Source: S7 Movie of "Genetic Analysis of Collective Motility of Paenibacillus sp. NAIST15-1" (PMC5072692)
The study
The authors isolated a rod-shaped, spore-forming soil bacterium, Paenibacillus sp. NAIST15-1, from weed roots. They film how it moves on agar of different hardness and use gene disruption to study what its motility needs.

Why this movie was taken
It is part of a test of whether surface wetness affects the visible moving groups of cells ("wandering colonies") that the strain forms on hard agar. Wild-type cells were spread on a 1.5% agar plate and kept at 37°C until such colonies appeared. Then 200 µl of water was poured onto them and the cells were filmed immediately by video light microscopy. Single panel, transmitted light, no fluorescent marker; the brown tint does not report anything. The movie is real time, about 10 s; the date and clock are printed at lower left (about 15:31:44 to 15:31:54). The moment of adding water is not stated to be in the movie. Scale bar 20 µm.

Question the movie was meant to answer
How are the cells arranged, and how do they behave, just after water is added to the colonies?

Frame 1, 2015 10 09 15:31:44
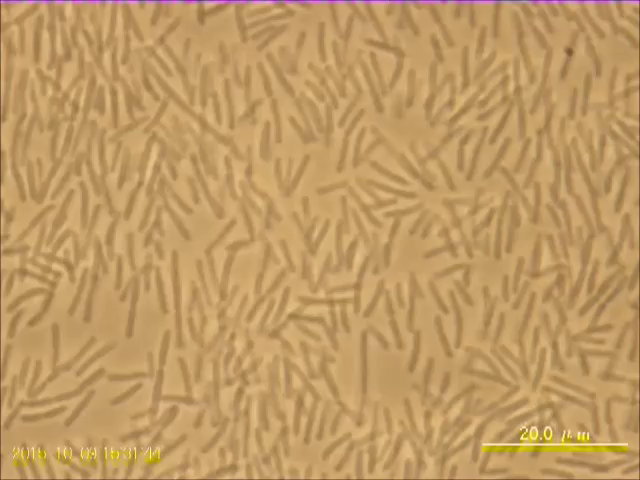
These rod-shaped cells come from wandering colonies, groups that travel together across hard agar. Paenibacillus species generally swarm with flagella spread around the cell body, as shown in P. vortex [PMC2268691], each a helical filament turned by a rotary motor in the membrane; the filaments are too thin to see here. On 1.5% agar the liquid film is very thin, so surface tension and friction probably press cells together and leave flagella little fluid to push against. In that setting, packed neighbours that share liquid and align can move where single cells may stall. Flooding the colonies tests this: if scarce water holds the groups together, extra water should let cells separate and swim individually.

The cells are now a crowded but loose population, not a compact colony with a sharp edge. Most rods are about 3–6 µm long, and cell-free gaps lie between them. Small rafts and fans cut across one another, yet most rods lean toward one shared axis across the field, so the loosened cells are not randomly oriented. That axis may be left from the original packing or imposed by the poured water; one frame cannot say. Some longer rods are probably dividing cells or unseparated daughters, and blurred, crossing rods suggest more than one depth of liquid. This fits colonies already loosened by water, though no earlier state is shown, and one frame cannot tell swimming from passive drift.

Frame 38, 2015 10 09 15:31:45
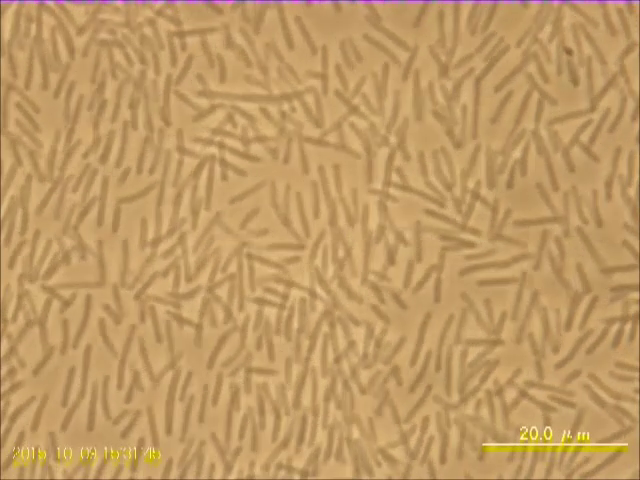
The cells are moving vigorously, and within a fraction of a second they have exchanged nearly all their neighbours. Local movement is typically about 12 µm/s. The fan of rods in the middle of the field has broken up, earlier gaps have filled and others have opened. Near the right side, a raft of roughly parallel, partly overlapping rods gathered and then loosened again within a fraction of a second. Groups are therefore brief encounters, with no lasting colony core.

Active swimming explains this best. Rods move mainly along their own long axis, more than twice as fast as sideways, and about as many go one way along it as the other. The field as a whole drifts by only about 1 µm/s, so a residual current from pouring contributes little, and Brownian motion should shift rods this long by only about a micrometre in a second. Flagellar rotation probably drives the swimming, with the added water giving the filaments fluid to push against.

Most rods still share a common axis, but cells a little more than one length apart travel independently. They are therefore aligned without moving as one group, and contact between crowded rods probably keeps them so. Crowding stays similar across the field, so the cells are mixing rather than visibly dispersing or regrouping into a compact colony.

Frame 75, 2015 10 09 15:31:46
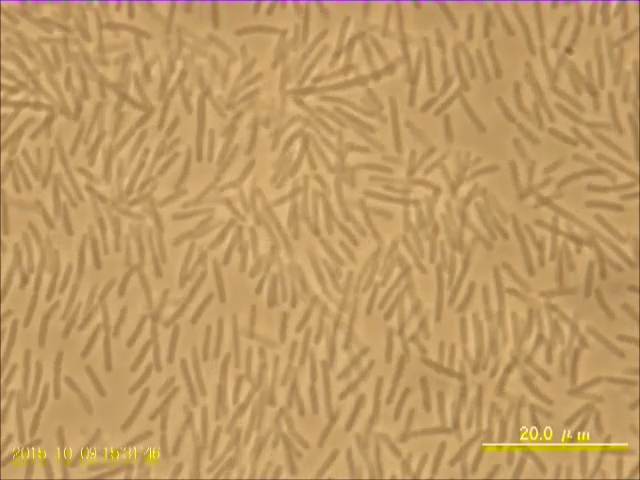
The cells keep swimming and remixing, with no sign of rebuilding a wandering colony. Typical local speed, near 12 µm/s in the first second, slips toward 10–11 µm/s, a first slight slowing. In the right half of the field, a row of four or five short parallel rods appears and dissolves within roughly a fifth of a second, while a converging fan is renewed for nearly half a second. Alignment is therefore continually made and lost as rods meet, rather than held by lasting contact between cells.

One long element, roughly 15 µm and probably a chain of unseparated daughters or rods aligned end to end, stays recognisable in the upper middle. It advances about 10 µm, mostly along its own length, while the shorter rods beside it are replaced and a new fan forms around its trailing part. Its length probably resists turning in collisions. Because it follows its own axis while its neighbours cross it in other directions, flagellar thrust is a better explanation than carriage by local flow. Gaps open and refill without overall thinning, so the cells still share a crowded space despite the added water.

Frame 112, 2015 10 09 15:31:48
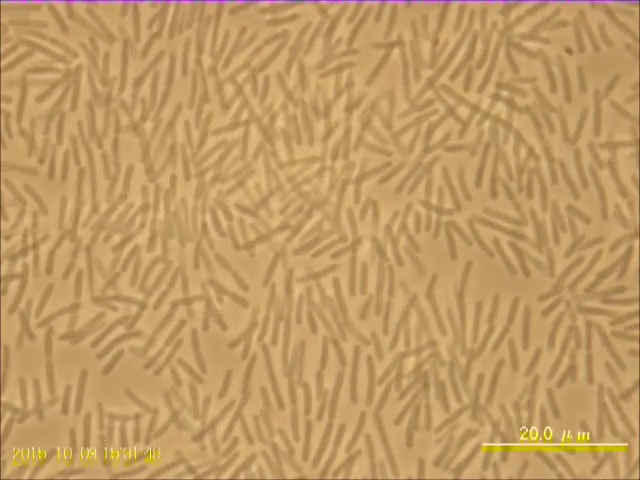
The cells are still swimming and swapping partners, now at roughly 9–10 µm/s locally, about a fifth slower than in the first second. Some groups hold together for a while. On the right, a raft of about four slanted rods seems to stay recognisable for roughly 0.4 s while shifting about 3 µm, and around it much of the right half is filled with rods lying close to the shared axis. Swimmers can thus travel side by side briefly within a wider aligned background. The radial fan near the centre gives way to crossing, partly blurred rods.

The long element advances a further 5–6 µm in about 0.6 s, close to its earlier pace, before it is lost among its neighbours. A second long element has become visible farther right and slides along its own axis.

To the right of centre, a cell-free gap about 10 µm long and half as wide has opened in a few tenths of a second, with a new fan of rods at its edge. Because neighbours move apart in different directions, uniform drift does not explain this. Flagellar thrust and collisions probably do. Elsewhere crowding is unchanged, so this is probably a passing fluctuation, not dispersal.

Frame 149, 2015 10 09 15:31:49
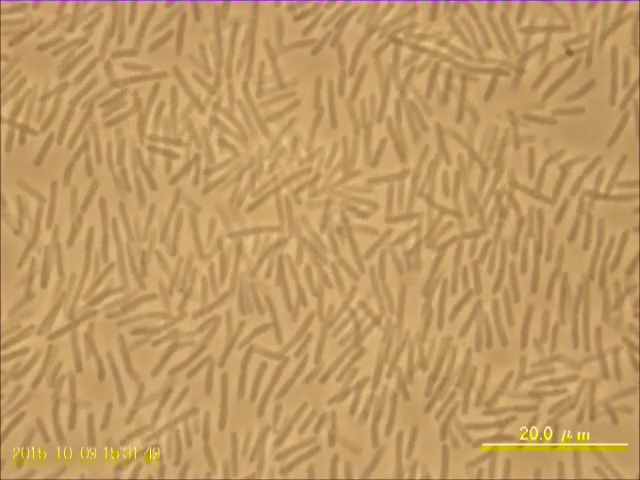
The cells are still swimming and exchanging neighbours quickly, although local speed has slipped to roughly 9 µm/s, about a quarter below the start. The gap right of centre refilled within about half a second while another opened near the upper right. This supports the reading that gaps are passing fluctuations rather than dispersal.

The shared axis remains strong across the field. In the right half it shows as a patch of many roughly parallel rods, more than 15 µm across, that stays aligned for about half a second although individual cells are hard to follow through it. Cells only a little farther apart than a body length move independently, even in opposite senses, so this is common orientation without a common direction of travel. Collisions between crowded rods probably align them, and the pattern can outlast its members.

In the upper right, a long element of roughly 17 µm, probably a chain or rods aligned end to end, moves about 7–8 µm in the first half-second, then nearly stalls while swinging to a shallower angle. Its shorter neighbours keep changing, so crowding or opposing thrust along its length probably checks it, since the mild general slowing is too small to explain a stall.

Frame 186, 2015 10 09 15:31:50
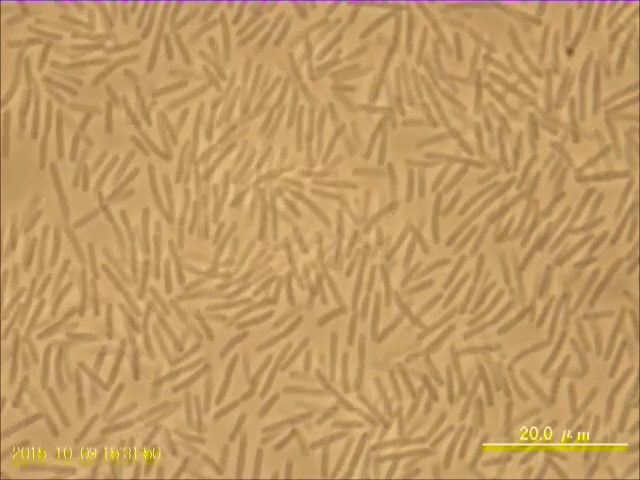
The cells keep swimming, but local speed is now about 8 µm/s, roughly a third below the start, so motility is declining steadily rather than fluctuating. The aligned patch in the right half persists beyond half a second. Its rods stand nearly parallel at first, then over about a second the prevailing direction tilts by roughly 30°, while individual cells are too quickly replaced to follow. The axis of the whole field turns the same way by a smaller angle. Collisions probably turn neighbours together, so newcomers tend to adopt the local direction. Near the centre, a fan of rods converging on one point persists for about 0.4 s and shifts only some 4 µm, although its members rearrange.

The long element in the upper right stays near its place for a few tenths of a second, then can no longer be told from crossing neighbours, so its fate is unclear. The gap beside it has refilled, and smaller ones have opened and closed elsewhere. Crowding is unchanged and no compact edge forms, so the cells share an axis without returning to a wandering colony.

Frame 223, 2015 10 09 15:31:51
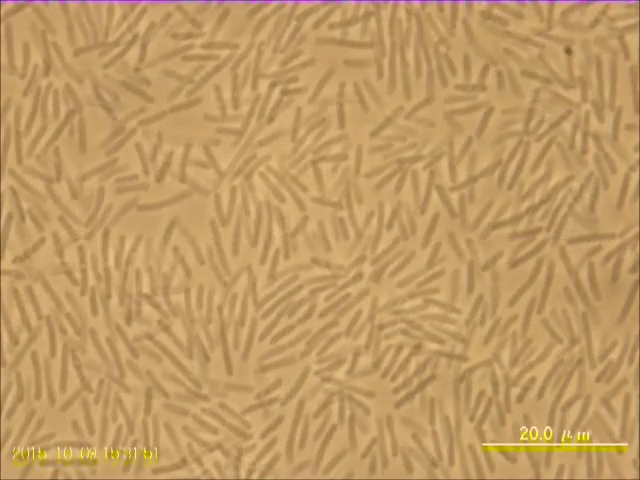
The cells keep swimming and rearranging, but more slowly and with less common alignment. Local speed is about 7 µm/s, some 40% below the start. The aligned patch in the right half has now broken up after lasting well over a second, and the axis shared by the whole field weakens at about the same time. The patch's rods still share a slanted direction for the first few tenths of a second. Neighbours then pull apart around an irregular gap roughly 10 µm wide, which shifts and refills within about half a second. Crossing swimmers probably disrupt the alignment.

New order appears elsewhere at the same time. Right of centre, a few rods gather side by side and grow into a raft about 10 µm across, which stays near the same place for about 0.6 s. It borders a slanted patch of rods pointing another way. Such near-stationary rafts might form where neighbours' thrusts oppose and crowding blocks escape, although cells swap too quickly to test this.

Crowding looks unchanged, so thicker packing does not explain the slowing, and the flooded population is not rebuilding a compact wandering colony.

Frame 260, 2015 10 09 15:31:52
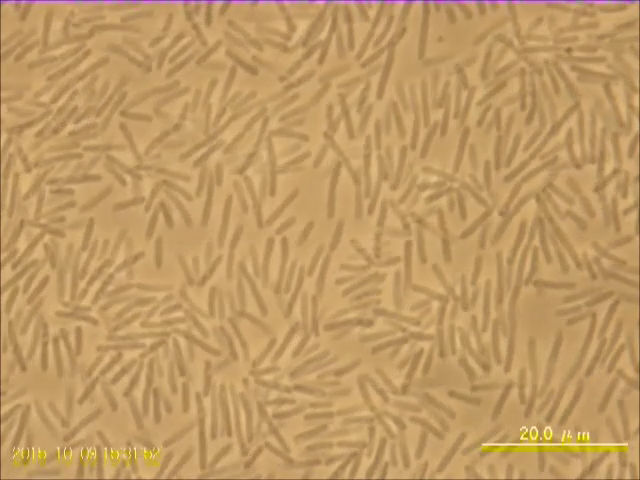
The cells are still swimming and swapping neighbours, now at only about 6–7 µm/s locally, little more than half the starting speed, and some structures last longer than before. Near the right edge, a cell-free gap opens early and seems to survive for about a second, not the half-second typical of earlier gaps. Midway through, several rods lying across the local direction enter its original place, and open space roughly 10 µm wide is left on the inner side. The gap therefore shifts as swimmers move in and out. Slower cells would take longer to fill a gap, so its longer life may follow from the slowing. With crowding elsewhere little changed, this still looks like local rearrangement rather than dispersal.

Just beside it, a long element of about 11 µm, probably a chain or dividing cell, keeps its angle for roughly 0.6 s and shifts only about 3 µm. Shorter rods then gather alongside into a fan that is still in place at the end of this interval, about 0.5 s later, while its members spread. Long, slow-turning cells might act as brief guides along which neighbours align, although one case cannot show this.

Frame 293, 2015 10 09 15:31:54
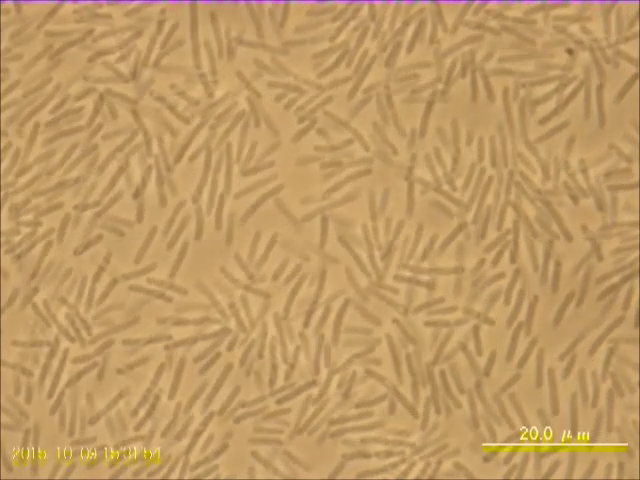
The flooded cells are still swimming and swapping neighbours at the end, but at about 6 µm/s locally, half the speed of the first second. Near the right side, the fan that gathered beside the long element is not lost. Its two arms of rods converge on an apex as an inverted V that persists through nearly all of this last second, making about 1.5 s since the fan formed, and drifts only about 5 µm while its members change. Swimmers arriving from two sides probably align with those already there and renew it. The gap beside it fills within half a second, then reopens.

Nearby, a pair of elements lying across the local direction, one nearly 10 µm long, barely moves for about 0.5 s while slanted rods change around it. Crowding or balanced thrust probably stalls them, and weaker swimming may help.

Over these 10 s, the cells form a loose, crowded swimming population with no compact wandering colony. That fits extra water freeing cells from their groups, although the dry state and any later regrouping are not shown. Their steady slowing, together with a weakening common axis, shows that the state just after flooding is not steady. Falling oxygen, cooling off the incubator or the change to plain water could each lower flagellar output, and nothing here tells them apart.

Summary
Wandering colonies are groups of cells that travel together on hard agar. In such thin liquid, packing and shared fluid probably help cells move, with flagella, unseen here, supplying thrust. Flooding should relax that constraint. At 15:31:44 the cells already form a crowded, loose population of rods, mostly 3–6 µm long, with small rafts and fans but also a common axis across the field. Nearly all neighbours change within a fraction of a second. Rods move mainly along their own length, both ways about equally, and cells little more than a length apart travel independently, while the whole field drifts by only about 1 µm/s. Individual active swimming is therefore the best reading, not Brownian motion or a current. The swimming then slows steadily: typical local speed is about 12 µm/s at first, 8–9 µm/s midway and 6 µm/s by 15:31:54. The common axis holds until about 15:31:50–51, then weakens. Rafts, fans and gaps about 10 µm wide form and dissolve in about 0.2–0.6 s, but some late ones last longer: a gap about a second and a fan that becomes an inverted V about 1.5 s. Collisions probably align the rods. Crowding hardly changes, and no compact colony returns.

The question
Just after water is added, the cells are loosely and unevenly arranged, crowded and partly aligned along one axis, and they swim individually while constantly swapping neighbours. The frames at 15:31:44, 15:31:46, 15:31:49, 15:31:51 and 15:31:54 all show this loose arrangement; the motion between them shows the swimming and its slowing. The movie answers the descriptive question clearly for this field. It answers only partly whether wetness matters, because the intact colony, the pouring and a dry control are not in it. The study's S1 and S2 movies help: on unflooded 1.5% agar, wild-type cells form tightly packed, sharp-edged groups that mostly keep their neighbours for seconds and shift far more slowly. They were filmed on another day under coverslips, so the comparison is indirect. In S4, flooded cmoA mutant cells swim in a similar loose way, at about 8–10 µm/s without slowing, and its title takes this as evidence of functional flagella. Ten seconds cannot show whether cells later regroup, and flagellar use here is inferred. In P. vortex, diluted swarm cells nearly all became motile and then re-formed rafts within 2–15 min [PMC2268691].

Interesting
1. Local speed halves in 10 s with little change in crowding. P. vortex quickly lost motility under a coverslip away from air bubbles [PMC2268691], so falling oxygen is one candidate; cooling, the change to plain water or a decaying disturbance from pouring are others. Confidence in the slowing is high, in any cause low. Repeats with controlled oxygen, temperature and medium, and tracer beads to report flow, would separate them.

2. Alignment outlasts its members, as in the patch of 15:31:49–15:31:51 and the final V, and the whole field shares an axis although cells run both ways along it. Arriving swimmers may adopt the local direction, and the field axis may be left from the original packing or from pouring. I am fairly confident about the order, less about its source. Tracking sparsely labelled cells from before the water arrives, at several densities and in non-flagellated mutants, would test it.

3. Elements of roughly 10–17 µm sometimes nearly stall while shorter neighbours change, as at 15:31:49, but an earlier one keeps moving at about 10 µm/s, so length alone does not stop them. They could be chains or dividing cells that resist turning. P. vortex swarms also contain a minority of cells over 16 µm [PMC2268691]. Confidence is low, because rods end to end look similar. Membrane and septum staining, plus tracking by length, would help.

